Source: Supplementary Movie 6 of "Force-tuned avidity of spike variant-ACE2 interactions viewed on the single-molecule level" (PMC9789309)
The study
The authors use high-speed atomic force microscopy (AFM), single-molecule force spectroscopy and molecular dynamics simulations to study how Spike trimers of different variants move and interact with ACE2.

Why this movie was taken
It adds the receptor to the basic description of Spike. There are no cells: purified, prefusion-stabilised Spike ectodomain trimer (by context the Wuhan-1 reference strain) lies on mica in buffer at pH 7.4, with free soluble dimeric human ACE2 (10 µg/ml in the methods). Single panel. There is no fluorescent marker; the dark-to-bright gold scale is AFM topography, brighter meaning higher. Each image is built line by line by a scanning tip. Red arrowheads are added by the authors; in the related figure red arrows indicate ACE2 dimers. Scale bar 20 nm. Printed clock 0 to 102.438 s; the file seems to contain repeated frames, so the true interval (about 0.15 or 0.31 s) is unsure.

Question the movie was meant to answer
How do a single Spike trimer and soluble ACE2 behave relative to each other over time?

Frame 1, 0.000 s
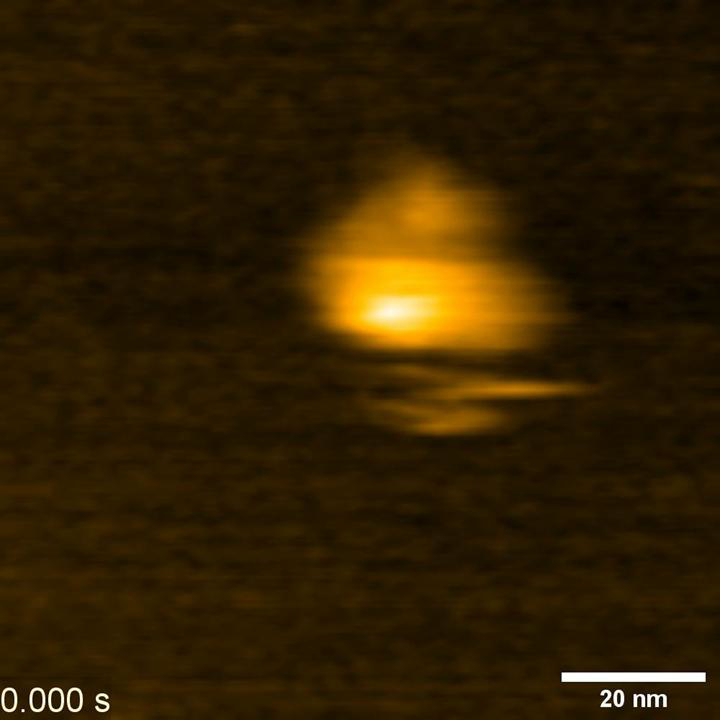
Spike is a homotrimer. Each protomer's S1 region carries a receptor-binding domain (RBD) that hinges between a closed "down" and an exposed "up" position, while S2 forms the central fusion machinery. From structural work, ACE2's peptidase domain docks only onto an "up" RBD, and a dimeric receptor offers two such domains. On a virion this attachment precedes fusion. Here prefusion stabilisation holds back the S2 refolding, and no membranes are present, so the experiment isolates attachment: whether freely diffusing ACE2 finds one trimer, how long it stays, and how both partners move.

At the start, one compact particle, most likely the Spike trimer, rests on the mica with a roughly triangular outline about 30 to 35 nm across, broadened by the tip. One side stands much taller, perhaps a raised S1 region or extra mass on top. Height jumps abruptly between neighbouring scan lines, suggesting that the complex shifted or gained mass while being imaged, though unstable tip contact could do the same. Beside the tall side, broken streaks mark something moving faster than the line-by-line scan can resolve. This could be a loosely held ACE2 or a flexible part of Spike; no arrowhead identifies it, so binding is not yet established.

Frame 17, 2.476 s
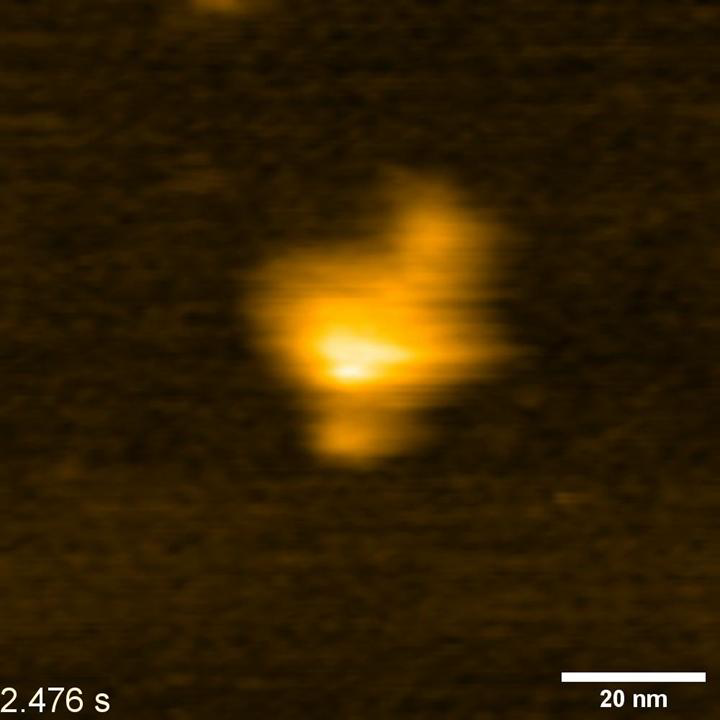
The Spike assembly stays together while its outer parts swing around a tall central body, which is what a trimer with flexible domains would do, with or without receptor attached. One lobe, shorter than the body, persists on the same flank, while the streaky material on the opposite side returns in different positions and reads as a fuller lobe by 2.476 s. A third projection on another side comes and goes. Free protein in solution would probably leave within milliseconds, so lobes that recur beside the body for over two seconds are probably tethered to it or held by the mica.

The lobes could be S1 domains swung outward, or ACE2 on a raised RBD. Their centres lie up to about 20–23 nm from the peak, which does not call for receptor: in other recordings from this study without marked ACE2, Spike's own lobes move just as freely, mostly 12–24 nm from the peak. Separate particles appear briefly at the field's edge, possibly ACE2 visiting the mica. The opening "compact particle" now looks multi-lobed, but ACE2 binding remains unproven.

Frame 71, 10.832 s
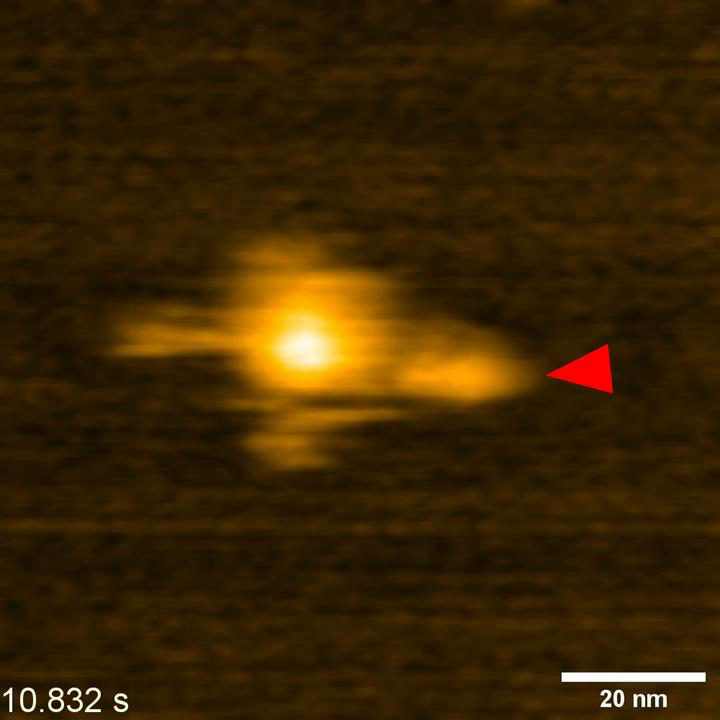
ACE2 probably docks on Spike during this interval and swings about its attachment, and some of it may leave again. The lobe present at 2.476 s stays 16–17 nm out at 2.785–3.095 s, within the range of Spike's own S1 domains, so it was probably not yet receptor. At 3.404 s that flank reaches out to about 24 nm, and the authors' ACE2 arrowhead follows it from 3.714 to 6.499 s, up to about 30 nm from the peak. At 5.261 s a second mass is marked on the opposite flank. The two lie about 40 nm apart, too far for one dimer, so they are probably two receptors on separate RBDs.

A second arrowhead type precedes both first markings by one image, and a third type marks streaks at 7.118–7.428 and 8.975–9.284 s, when no ACE2 arrowhead is present. The authors probably read these as arrivals and departures. By 9.594 s nothing is marked; from 9.903 s ACE2 is marked again on the side, 19 nm out at 10.832 s. Single-molecule force work puts the unloaded RBD–ACE2 bond at roughly 13 s (PMC8455130), so release here is plausible. A tethered receptor folding in and out could look the same, and a 19 nm lobe could also be S1.

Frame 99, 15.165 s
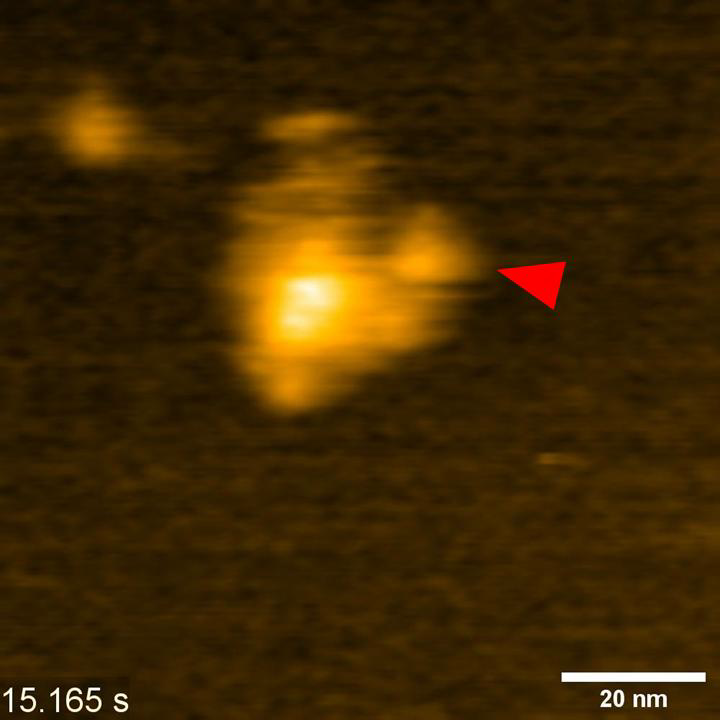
ACE2 stays with Spike through a large swing, strengthening the case for flexible tethering. After drawing closer at 11.760 s, the marked receptor reaches out as a beaded arm by 12.379 s and lies about 31 nm from Spike's peak at 12.998 s, beyond the usual reach of Spike's own lobes, with only a faint link between them. It then returns, reaching about 20 nm at 14.236 s. Next it moves around the trimer in steps of roughly 15–35° through 14.546 and 14.855 s, about 70° in all within a second, settling at about 15–18 nm. An RBD hinge probably sums with bending in the ACE2 dimer. The beads could be RBD plus ACE2, or the dimer's two halves.

Because positions along the way are imaged, a continuous tethered swing fits better than capture by another RBD or replacement by a second ACE2, though exchange between images cannot be excluded. A separate unmarked particle, possibly ACE2 on mica, appears by 13.617 s and barely moves through 15.165 s. Surface capture can therefore also hold protein for over a second, so persistence alone does not prove binding; following Spike while swinging is better evidence.

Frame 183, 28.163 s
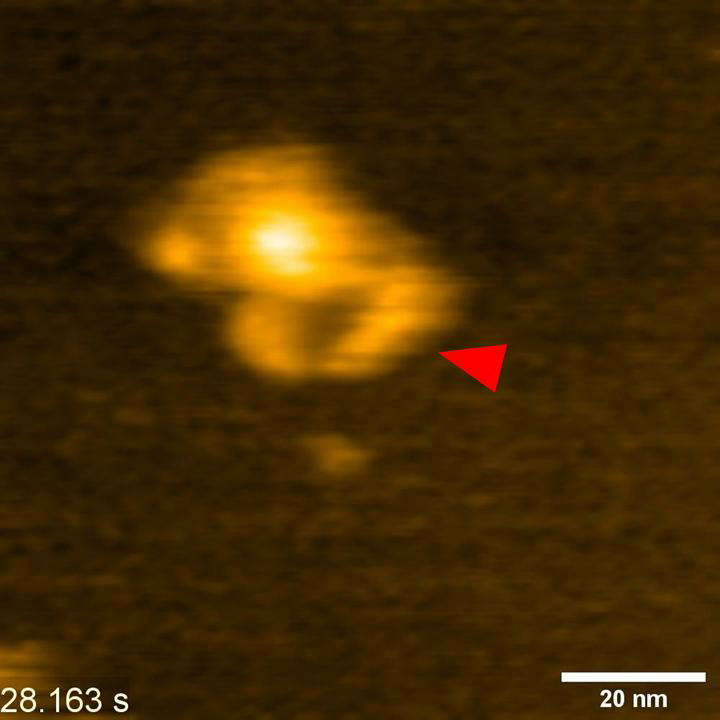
ACE2 remains with Spike and keeps swinging on one flank, while a second mass comes and goes on the neighbouring flank. The main receptor is an almost detached lobe about 22 nm from Spike's peak at 17.331 s and a continuous bent arm by 19.497 s. At 21.664 s it reaches out as two beads about 11 nm apart, the farther about 30–32 nm from the peak, and a similar chain recurs at 22.902 s. The outer bead lies beyond the usual reach of Spike's own lobes. The inner one, about 20 nm out, could be the other half of an ACE2 dimer or the S1 domain that carries it.

The neighbouring lobe is marked as ACE2 at 17.640–19.188, 20.116–20.426, 21.973–22.283 and 23.521 s. The second arrowhead type comes just before three of these and the third type after two, so the authors probably read brief visits. Yet between 19.5 and 23.8 s the lobe mostly stays 13–17 nm out, marked or not, so a hinging S1 domain is at least as likely. A further mass is marked on the upper flank at 26.925–27.853 s.

By 28.163 s the arm folds inward and meets the neighbouring lobe, enclosing a low gap. ACE2's second peptidase domain may be touching another RBD, but simple contact or tip broadening could also close the ring.

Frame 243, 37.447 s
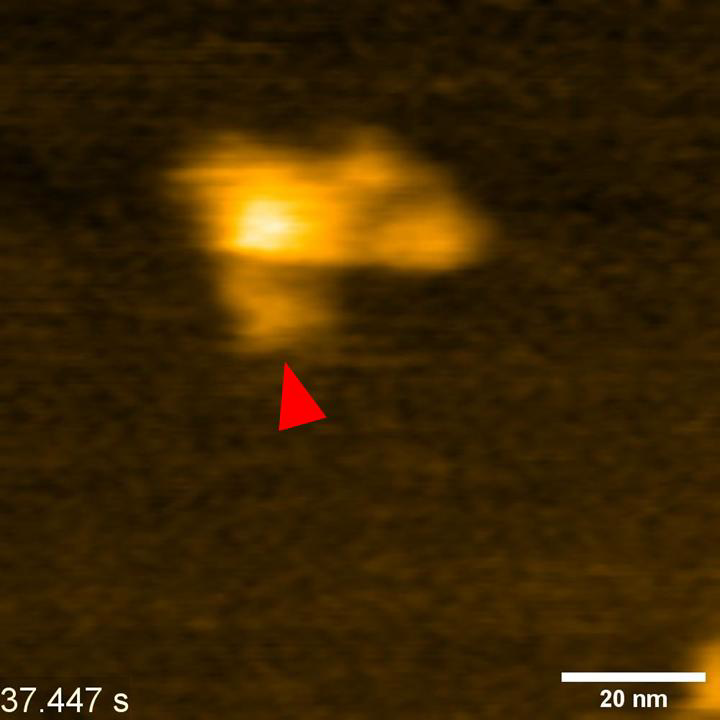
ACE2 probably detaches from one arm, and a particle then wanders over the mica beside Spike and back to it. The ring opens rather than locking shut: by 29.710 s it has become one thick lobe, and at 31.257 s a broken chain reaches about 28 nm from Spike's peak. This argues against a stable second attachment. At 32.805 s the marked arm lies on another flank as two beads about 11 nm apart, fitting an ACE2 dimer or an S1 domain carrying ACE2.

From 33.424 to 34.043 s a mass on the opposite lower flank is marked alongside this arm, so the arm did not simply swing there. At 34.043 s a particle lies just beyond the shortened arm, and at 34.352 s it is 36–38 nm from the peak, bears the third arrowhead type, and the arm is no longer marked. Detachment is likely, though another ACE2 could have been passing. If later sightings are one molecule, it lies about 40 nm out at 35.281 s, 22 nm at 36.519 s, 31 nm at 36.828 s and 20 nm, beside the lower lobe, at 37.138 s. By 37.447 s that lobe looks fuller and is marked as ACE2. This is an approach to contact over the mica rather than proven docking. The side lobe, within about 24 nm, could be S1 or receptor.

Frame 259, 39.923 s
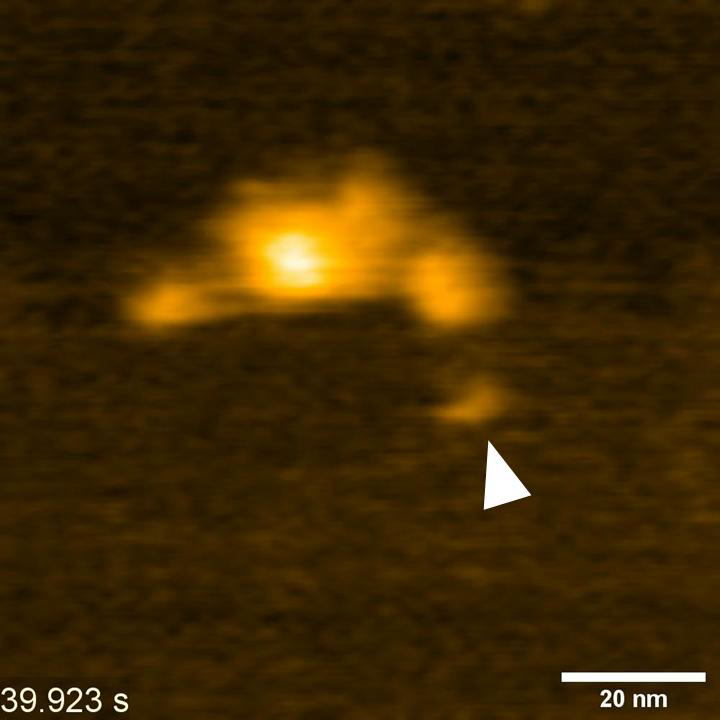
ACE2 probably visits more than one side of Spike, each time briefly. The particle that met the lower flank may be leaving again: at 37.757 s a faint bead lies between the lower and side lobes under the third arrowhead type, which again suggests departure, while the ACE2 arrowhead now marks the side lobe. Both lobes stay, at 11–14 and 22–23 nm from the peak, so an S1 domain may underlie each.

The two flanks move differently. The side lobe persists about 22 nm from Spike's peak, while the lower one breaks into streaks, re-forms as an arm by 38.994 s and is gone by 39.613 s. A lobe 18 nm out on another flank at 39.923 s could be that arm after an 80° swing, or a separate domain or ACE2.

At 39.304–39.613 s ACE2 is marked beyond the side lobe, ending in a bead 12 nm farther out, fitting an ACE2 dimer. By 39.923 s the gap is about 16 nm with no visible link, suggesting stretching, detachment or another ACE2. A particle 45 nm away at 38.685–38.994 s disappears beforehand, so it could have moved in, though its path is unseen.

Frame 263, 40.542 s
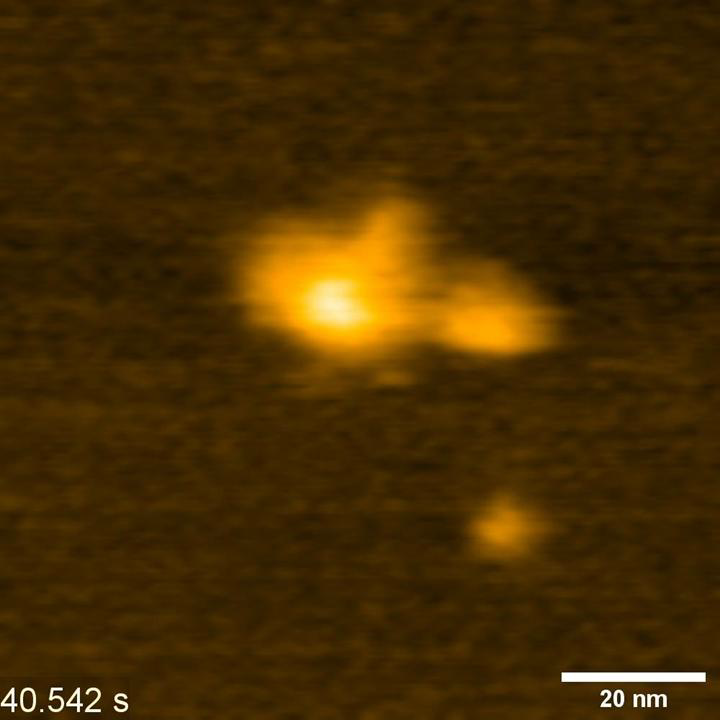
A particle, probably ACE2, is separating from the Spike assembly, while the side lobe that may have carried it stays behind. The gap between them widens from about 15 nm at 39.923 s to 23 nm and then 28 nm, with no visible link, while the side lobe stays 21 to 22 nm from Spike's peak. Between the last two images the particle moves in a different direction from the trimer, so drift cannot explain the separation. This favours detachment over the stretching I allowed before, and makes it unlikely that bead and lobe are the two halves of one intact ACE2 dimer, as I suggested at 39.613 s.

The particle probably now wanders on mica, which would explain why it is still visible. Whether an ACE2–RBD bond broke is less certain, since a passing ACE2 might never have docked. The side lobe could be another ACE2 or an exposed S1 region. On the opposite flank, the lobe draws in from 19 to 13 nm and then merges with the body or is lost, fitting a flexible tethered domain or receptor.

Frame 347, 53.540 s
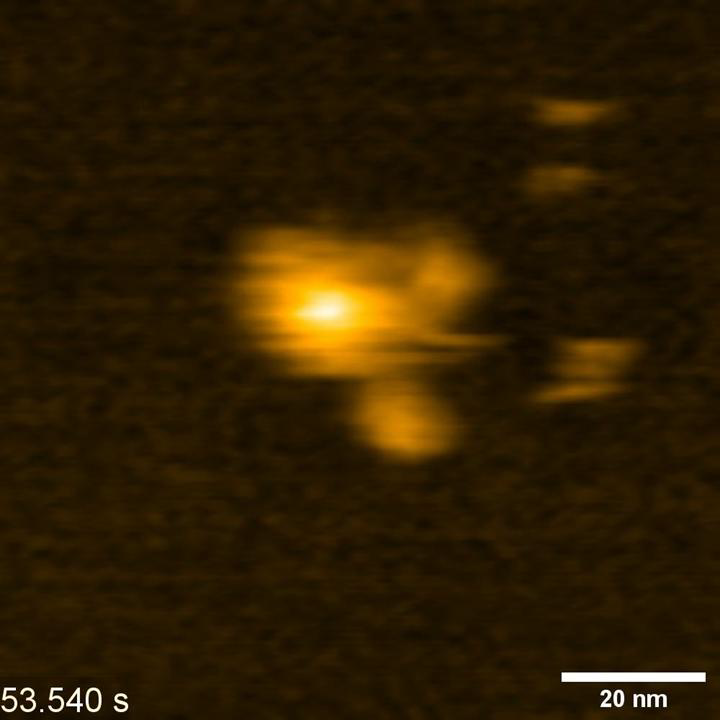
Spike probably carries ACE2 on changing flanks, while the particle that separated stays away. That particle moves about 7 nm farther out by 42.708 s, 45 nm from Spike's peak, is still on the mica nearly 50 nm away at 43.946 s and is gone by 44.256 s. This supports detachment followed by wandering.

A lobe opposite the side lobe is marked as ACE2 from 43.946 to 48.279 s, 17–23 nm from the peak, and another mass is briefly marked on the upper flank at 45.184 s, about 27 nm out. From 47.660 s a lower arm is marked as well, so one receptor did not simply swing across. The third arrowhead type at 48.588–48.898 s suggests that the first receptor leaves as its lobe draws in, but a projection 19 nm out is back on that flank at 49.207 s. A folding S1 domain, with or without ACE2, therefore remains possible.

The lower arm first shows two beads about 11 nm apart, fitting an ACE2 dimer, then shortens. By 52.612 s it is no longer marked, and the third arrowhead type points to streaks about 50 nm away, yet a lobe 15–19 nm out remains, as Spike alone could show. An upper arm then extends and is marked at 53.231 s. The streaks at 53.540 s probably record untethered protein moving over the mica.

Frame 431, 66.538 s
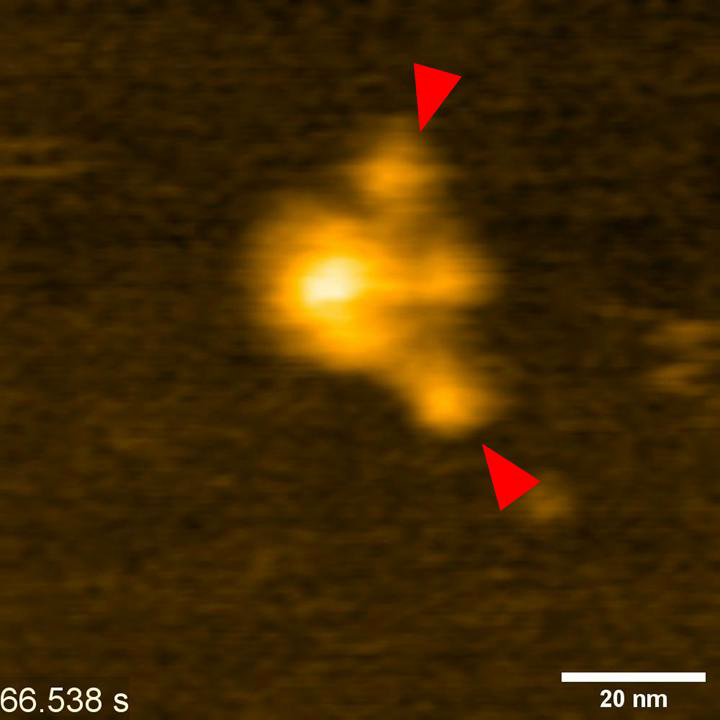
Spike probably carries two ACE2 receptors at once for much of this interval, on different protomers. At 55.706 s one marked arm ends in two beads about 10 nm apart, and at 56.016 s it reaches about 30 nm, beyond the usual reach of Spike's own lobes. From 57.254 s a second mass is marked on the other side of the same flank, about 24 nm out by 57.873 s. Their ends lie roughly 28–35 nm apart, too far for the two halves of one dimer. However, the upper mass usually sits only 14–20 nm out, and two bare S1 lobes could be spaced this way, so the upper receptor rests partly on the authors' marking.

Occupancy may also flicker. The third arrowhead type marks the upper flank at 60.349 s as the lobe draws in, and a lobe is back 20 nm out at 60.968 s under the second type. Release and recapture within 0.6 s would need ACE2 very close by, so folding in is an equally good reading. At 64.681 s three masses are marked, two of them close together on the upper side. Both main arms stay mobile: the lower swings about 40° toward the opposite flank by 64.372 s, then returns, while the upper blurs into streaks. The lobe between them could be the third S1 region or part of a receptor. Isolated particles 40–45 nm away show unattached protein nearby.

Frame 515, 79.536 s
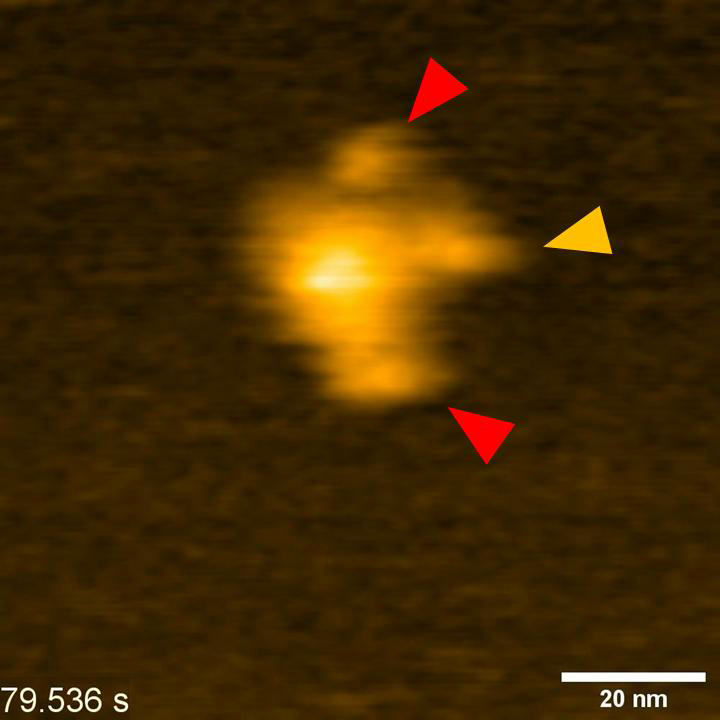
Spike probably keeps ACE2 at the lower site throughout, while the upper receptor or its attachment is more changeable. The lower mass stays on its flank, about 15–24 nm from Spike's peak. It becomes a two-bead pair lying beside the body by 73.037 s, points outward at 75.204 s and lies across again at 77.370 s. That fits an ACE2 dimer pivoting on its tether, although its 7 nm bead spacing is shorter than before, perhaps because it tilts.

The upper arm stretches to about 25 nm at 68.705 s, draws in by 70.562 s and stands almost detached, 23 nm out, at 70.871 s. It folds in and re-extends several times: the second arrowhead type marks it at 70.871, 72.418, 73.347 and 74.585 s, and the third type at 73.966, 74.894 and 79.227 s, so the authors probably read repeated arrivals and departures. It is absent at 75.204 s while the body elongates, but back by 75.513 s and about 20 nm out at 76.132 s. Capture from solution at this ACE2 concentration would be unlikely within such fractions of a second, so folding inward, or a receptor held close by on the mica, is the better reading.

By 79.536 s three projections coexist. The side one newly bears the second arrowhead type, so the authors probably read another ACE2, but at 17 nm it could equally be S1.

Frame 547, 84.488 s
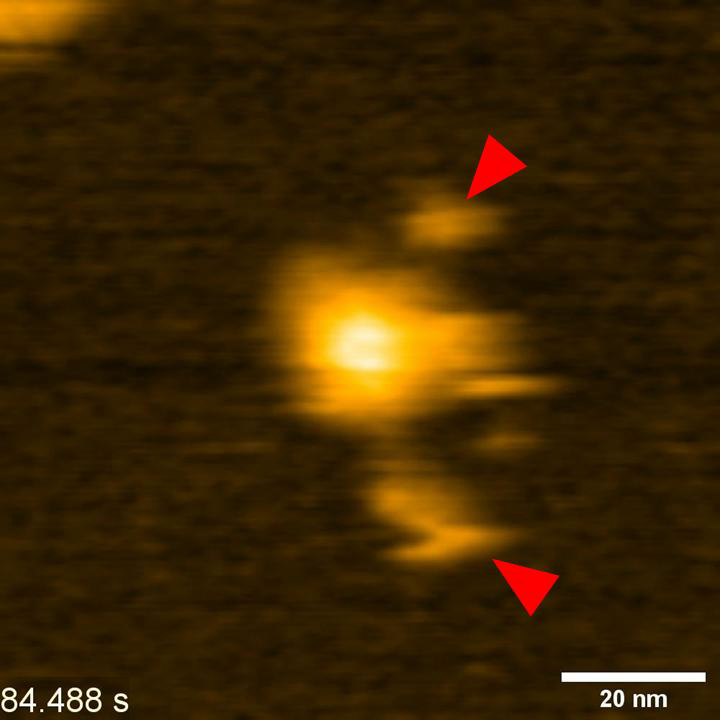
Spike may briefly have ACE2 at all three protomers. The side projection, which I left as S1 or more ACE2, is now marked as ACE2 alongside the upper and lower masses at 79.846–80.465 and 81.084 s. Cryo-EM shows that a trimer can bind three soluble ACE2 monomers (PMC8863989), though three dimers would be more crowded. However, the side mass stands only about 12–18 nm from Spike's peak, where bare S1 domains also lie, and it comes within about 11 nm of the upper lobe, so the two could be halves of one dimer.

The side mass breaks into streaks by 82.941 s and stays unsettled, probably moving faster than the scan rather than leaving. The upper one holds steady near 20 nm, its visible link fading. The lower one folds in and swings across Spike's lower side at 83.560 s, then probably reaches out as two beads about 9 nm apart, the farther 30 nm from the peak. Exchange remains possible there. Spike and the upper mass shift together by about 10 nm, but drift could explain that.

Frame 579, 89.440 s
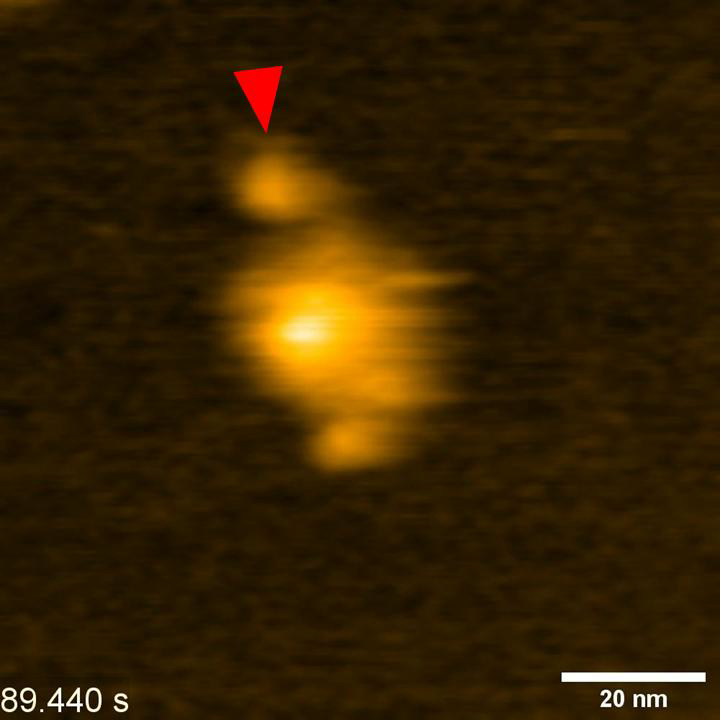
Spike probably keeps ACE2 at its lower site until about 87.9 s, while the upper receptor folds in or leaves and one reaches out again. The lower arm shortens from about 30 nm to 17–19 nm from Spike's peak, shows two parts about 10 nm apart by 86.035 s, which fits an ACE2 dimer lying across, then swings roughly 45° sideways and returns. From 88.202 s it is no longer marked and lies only about 14–18 nm out, where an S1 domain without receptor would look the same. The upper lobe draws in from 21 to 16 nm and merges with the body by 86.964 s. At 89.130 s a new upper projection bears the second arrowhead type, and at 89.440 s a marked lobe stands 21 nm out, linked to Spike and about 50° from the earlier direction.

Re-extension of a tethered receptor remains possible, but nearly three seconds with little separate upper mass also fit a new arrival. A separate particle wanders more than 40 nm away, and ACE2 moving over mica could resupply Spike faster than my solution-based estimate allowed. The side mass no longer stands apart, only broadening and streaking that flank, so simultaneous triple occupancy gains no support.

